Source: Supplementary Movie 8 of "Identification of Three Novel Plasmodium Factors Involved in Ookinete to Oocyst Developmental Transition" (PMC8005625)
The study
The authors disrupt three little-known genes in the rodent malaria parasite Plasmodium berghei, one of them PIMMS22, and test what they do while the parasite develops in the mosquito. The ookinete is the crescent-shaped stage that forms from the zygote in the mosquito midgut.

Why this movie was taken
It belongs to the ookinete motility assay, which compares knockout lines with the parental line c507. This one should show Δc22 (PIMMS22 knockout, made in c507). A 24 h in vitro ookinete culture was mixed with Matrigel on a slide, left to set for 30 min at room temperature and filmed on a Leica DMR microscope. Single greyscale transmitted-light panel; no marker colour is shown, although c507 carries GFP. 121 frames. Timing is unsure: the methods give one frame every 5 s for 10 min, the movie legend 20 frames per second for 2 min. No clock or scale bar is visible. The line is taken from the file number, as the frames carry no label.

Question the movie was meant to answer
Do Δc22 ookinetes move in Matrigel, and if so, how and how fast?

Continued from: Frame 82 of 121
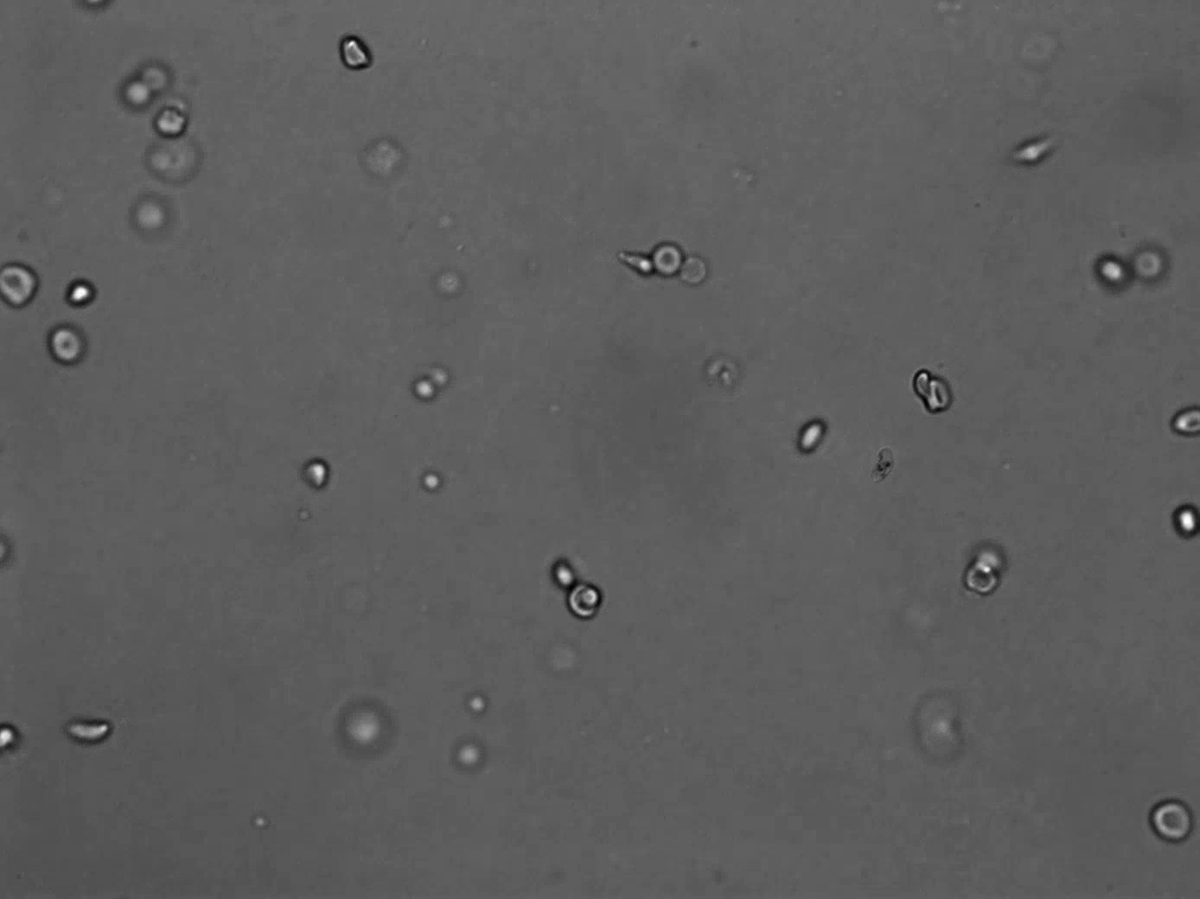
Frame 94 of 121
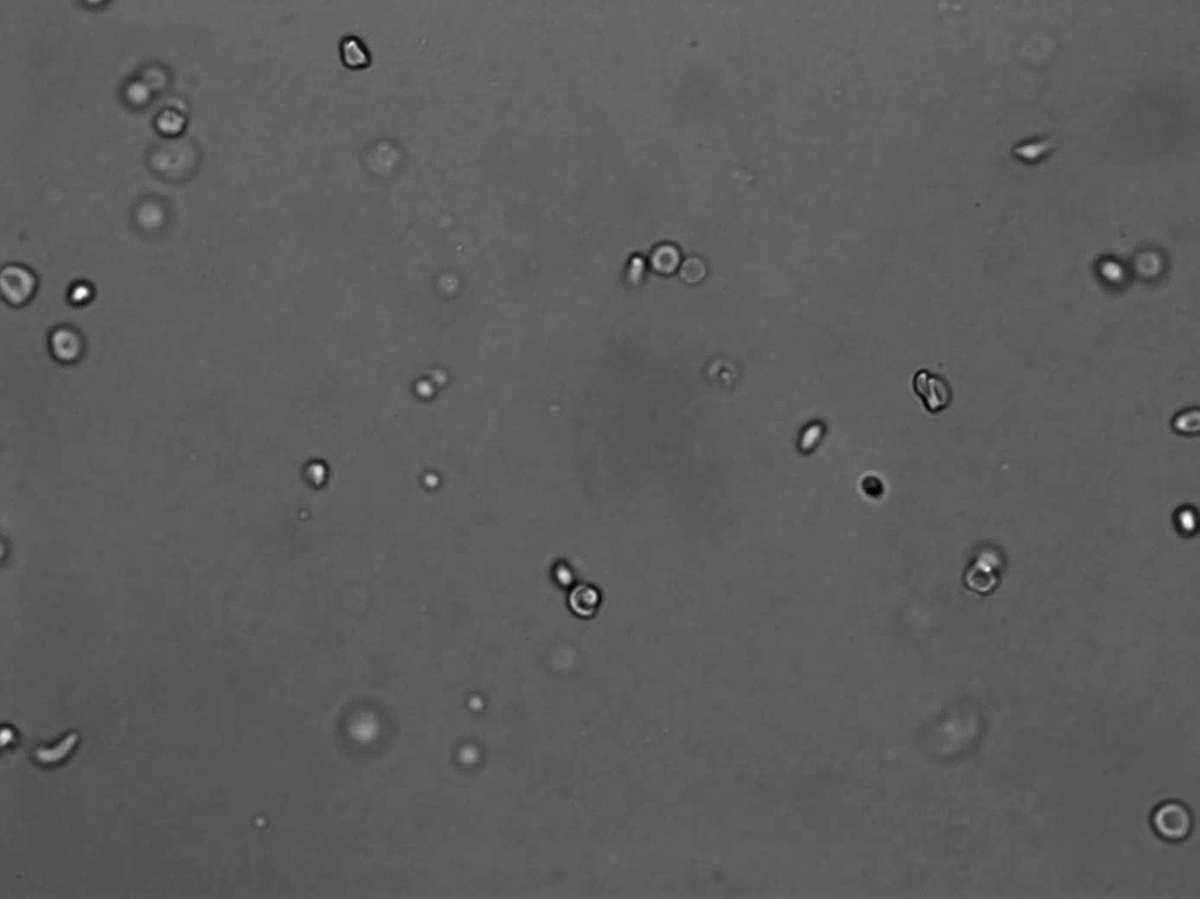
The ookinete stopped by the rounded pair now slips around the nearer cell rather than entering it. Its body first foreshortens against that cell, then reappears lying along its flank, about 80° off its former course, with the rear drawn up by about 0.4 of a length (4–5 µm/min at 5 s per frame). The rounded cell barely moves, so the obstacle probably deflected the parasite, though its own helical path could also have turned it.

The blunt-fronted ookinete glides unhindered: its bend reverses, straightens, then returns to the original side, roughly one full roll, while its rear advances about 0.7 of a length (7–8 µm/min). If this is Δc22, roll and thrust remain coupled.

The retort-like cell advances narrow end first, then shortens to a compact dark dot and nearly stops travelling sideways. It is probably end-on and heading through depth, as before its earlier re-extension; rounding up cannot be excluded.

The blurred body turns toward a diagonal; the tapered possible third ookinete stays in place.

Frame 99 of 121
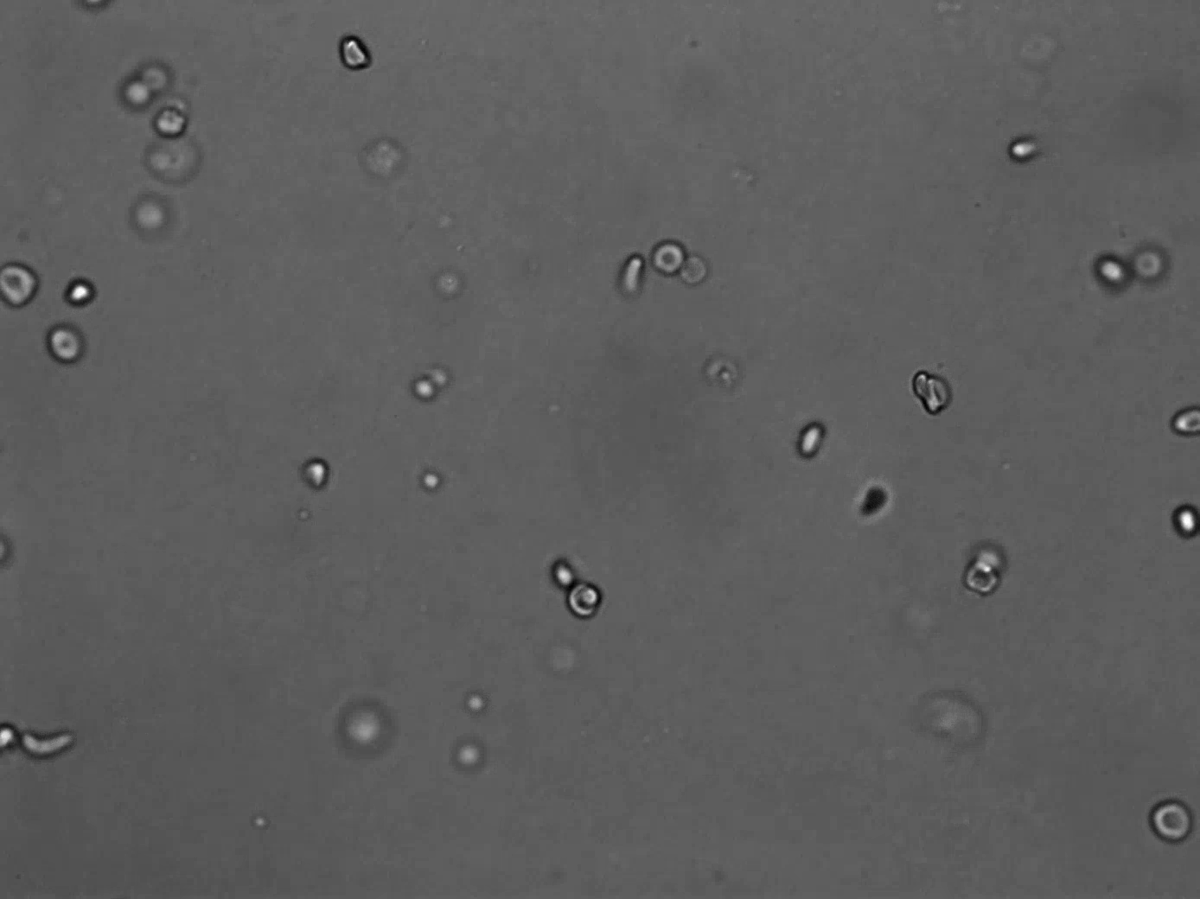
The blunt-fronted ookinete steers more than it advances. Its leading end swings about 35–40° toward the concave side and comes up to a small bright cell, but its rear follows by only 0.1–0.15 of a body length (about 3–4 µm/min at 5 s per frame). Most of the turn comes first, before the tip nears that cell, so the obstacle alone probably does not explain it.

The ookinete beside the rounded pair comes back into view as a longer, slightly curved body, levelling into the focal plane with little net travel. The nearer rounded cell shifts slightly away while its partner stays put, suggesting a light push.

The retort-like cell unfolds from its dark dot and moves off narrow end first, which supports an end-on turn and argues against rounding up.

The possible third ookinete shifts about 0.15 of an ookinete length, broad end first, and foreshortens. So small a shift could be tumbling in place as easily as gliding, so it should not yet count as motile. The blurred body turns through upright to the opposite diagonal, which is better evidence that activity extends beyond two cells.

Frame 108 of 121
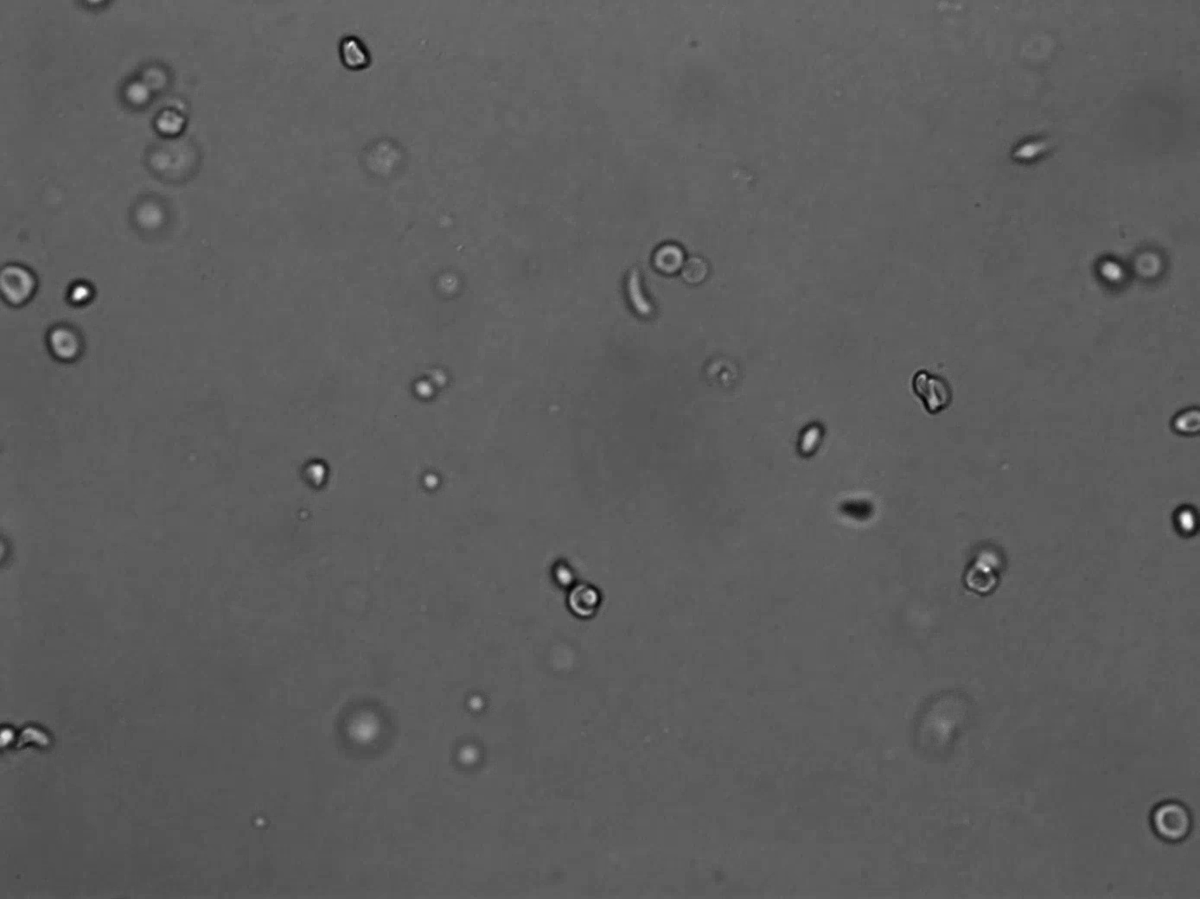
Both ookinetes change course beside other cells, by different amounts. The blunt-fronted one meets the small bright cell. Its rear draws up by about 0.4 of a body length (roughly 6 µm/min at 5 s per frame), but its front gains little. Its outline shortens and arches the opposite way, front dipping at that cell, which does not shift. A half-roll with tilt would explain this; buckling against the obstacle is possible, because thrust from behind is continuing while the front is held.

The other ookinete gets past the rounded pair. Its crescent lengthens into view, its leading end swings about 30–40° toward the concave side, and its rear follows by only about 0.2–0.25 of a length (3–4 µm/min). The pair stays put, so the cell was steered or deflected, not trapped. If this is Δc22, slow progress here again has local causes.

The retort-like cell turns about 50°, narrow end first. The possible third ookinete flips to a compact spot about a third of an ookinete length away for a single frame, then returns and re-extends as the same spindle. A jump out and back within 10 s fits tumbling about a fixed point better than gliding, so its identity as an ookinete is weaker. The blurred body swings back toward upright.

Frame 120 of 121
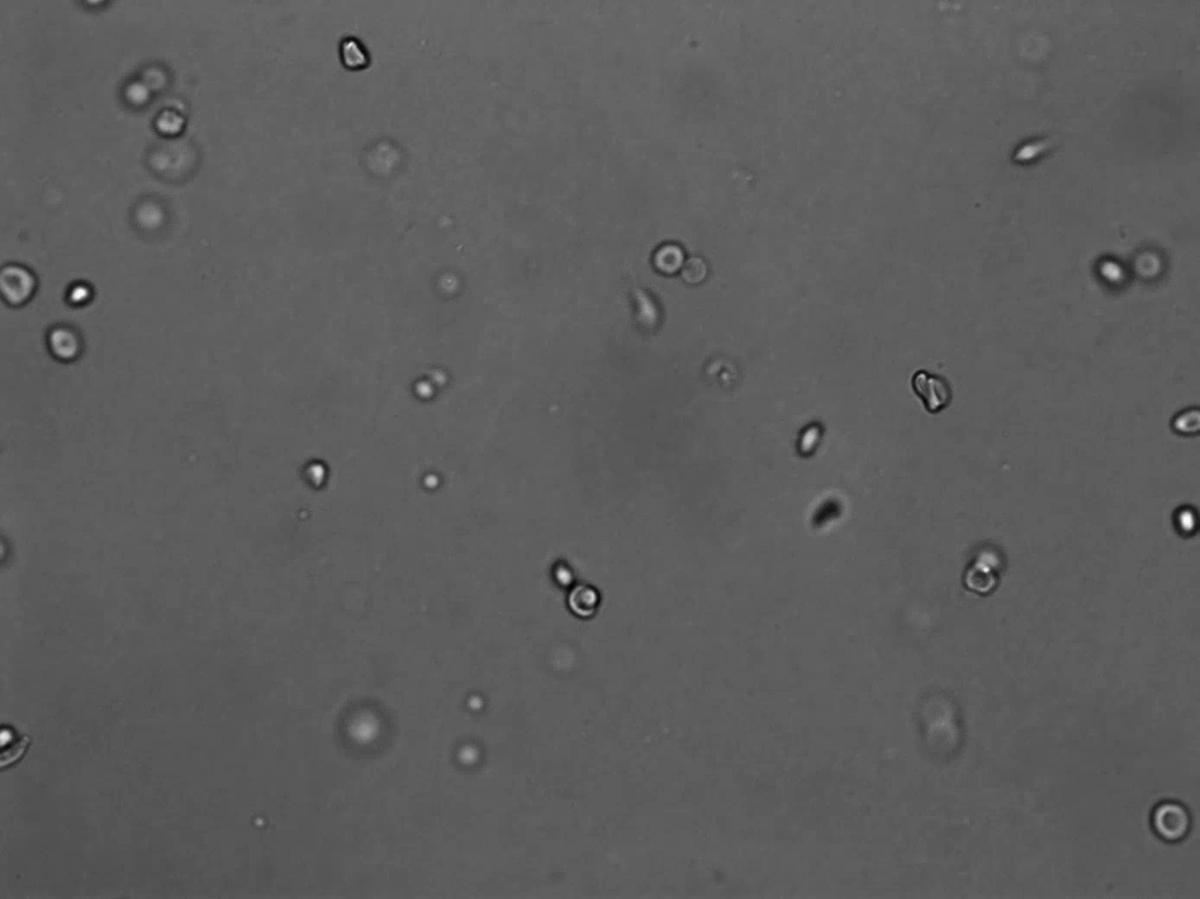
The blunt-fronted ookinete slips past the small bright cell instead of stalling against it. Its arched body straightens, its front swings steeply alongside that cell, and its bend returns with the concave side reversed as the front reaches the edge of the field. A half-roll now explains the earlier arching better than buckling. Its rear advances about 0.4–0.5 of a length (5–6 µm/min at 5 s per frame), while the bright cell barely shifts.

The other ookinete clears the rounded pair, then shortens and blurs: its rear draws up by about 0.3 of a length while its front hardly gains, so it is probably diving out of the focal plane.

The retort-like cell moves half an ookinete length narrow end first, then turns about 40°. The possible third ookinete stays put.

If this is Δc22, helical gliding persists to the end without PIMMS22. Whether its speed is normal needs many cells compared with c507. A 1 s interval would make these speeds implausibly high, so 5 s is likelier.

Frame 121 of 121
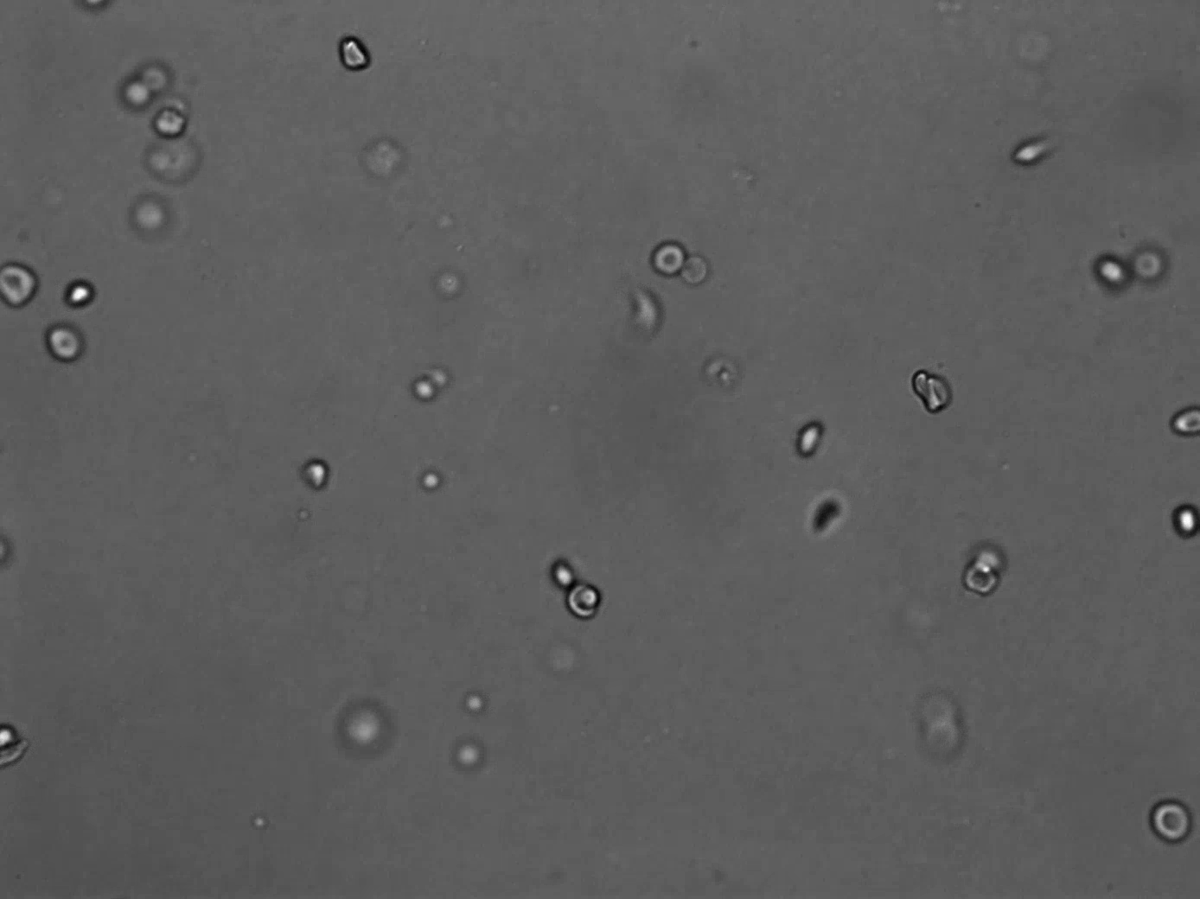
The blunt-fronted ookinete is still active at the edge of the field: in this single frame step it turns about 20° around the small bright cell, its visible rear end swinging by roughly 0.1 of a body length while its front lies beyond the field. It has therefore not stalled, although its speed can no longer be followed.

The ookinete that has just cleared the rounded pair barely advances. Its blurred outline slims and its crescent becomes clearer, with little change in position, which suggests slow rolling or tilting rather than a stopped motor. That fits a parasite moving partly in depth, but one step cannot confirm the dive suggested in the last note.

The retort-like cell continues its turn by about another 15–20°, narrow end still leading, and lengthens into a slightly bent profile. The surrounding cells hold still, so the local changes are not gel drift.

If this is Δc22, parasites without PIMMS22 kept gliding and corkscrewing through the recording, with pauses and changes of speed. This movie alone cannot show whether their average speed equals that of c507, or whether they could cross a midgut.

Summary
Ookinetes cross the mosquito midgut by gliding. In other work, an actin–myosin motor under the plasma membrane drives secreted adhesins rearward, while microtubules stiffen the crescent. Times assume 5 s per frame; 121 frames then fill exactly 10 min, the interval this kind of assay has used before (PMC5520436).

Two clear ookinetes glided in the gel. The one starting beside a small rounded cell moved from the outset, its bend reversing every 25–40 s for the first 200 s, as expected of a rigid crescent corkscrewing about once a minute. It covered about seven body lengths in net distance (eight along its track), fast until about 205 s and slower afterwards, reaching the field's edge by 595 s. The lone ookinete barely moved for 70 s, was plainly gliding by 115 s, met a rounded cell at about 380 s, slipped around it and then blurred, probably moving in depth. It covered about 3.4 lengths net and rolled more slowly, about once in 90–100 s. From about 280–320 s both went from dark to clear or bright while stationary cells did not change, so both probably crossed the focal plane.

A smaller, retort-like cell also travelled throughout, overlapping a rounded cell that changed shape (about 145–290 s). Most other cells barely moved, so gel drift cannot explain this.

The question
Partly answered. If this is Δc22, its ookinetes do move in Matrigel, by forward gliding with probable corkscrew rolling, curved steering and pauses. Frames 1–24 show gliding starting in both cells, 1–59 repeated bend reversals, and 77–121 continued movement around obstacles. With a body of 10–12 µm and 5 s per frame, net speed is about 7–8.5 µm/min for one cell and 3.5–4 for the other, with short stretches up to 20. In other work, wild-type ookinetes in Matrigel moved at 10.5 ± 2.3 µm/min along their path, gained 66 ± 17 µm net in 10 min, looped every 1.6 ± 0.4 min and advanced about 12.6 µm per loop (PMC4286792). The first cell's net gain (70–85 µm) falls within that range and the second's (35–40 µm) below it; the first gained about 12–14 µm per roll early on. Such agreement also supports the 5 s interval. In the paper's c507 movie ookinetes likewise glide along curved paths. Two clear cells, unlabelled genotype, uncertain timing and no scale mean the movie cannot show normal average speed or midgut invasion.

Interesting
1. The retort-like cell travels narrow end first from the start, about five ookinete lengths net. Motility may not require complete elongation. Movement is clear, and its polarity argues against passive carriage, although some round cells also wander in the c507 movie. Identity is moderately likely, since it could be a tilted ookinete. Test by filming in three dimensions with the c507 GFP and an ookinete surface marker such as P28.

2. The rounded cell it overlaps first creeps toward it by about 0.17 of an ookinete length before contact (frames 7–27), then reverses, goes from round to oval, then indented and two-lobed, and stays altered after the parasite leaves (frames 42–121). The parasite may haul the gel rearward as it advances, then indent or damage the cell; drift of that one cell and its rotation are alternatives. The creep is clear; its cause and any damage are of low to moderate confidence. Test with beads in the gel for traction, and a membrane dye and leakage reporter in confocal stacks.

3. The ookinete nearing the field's edge slows from roughly 11–14 to 5–6 µm/min net, while bend reversals continue but become less regular. It crosses the focal plane during the slower phase, so travel in depth probably hides part of its speed; declining adhesin stores or grip, obstacles, local gel or light damage could contribute. The slowing is clear in this one cell, its cause unknown. Test by tracking many Δc22 and c507 cells in three dimensions at varied light doses, measuring roll and speed separately.

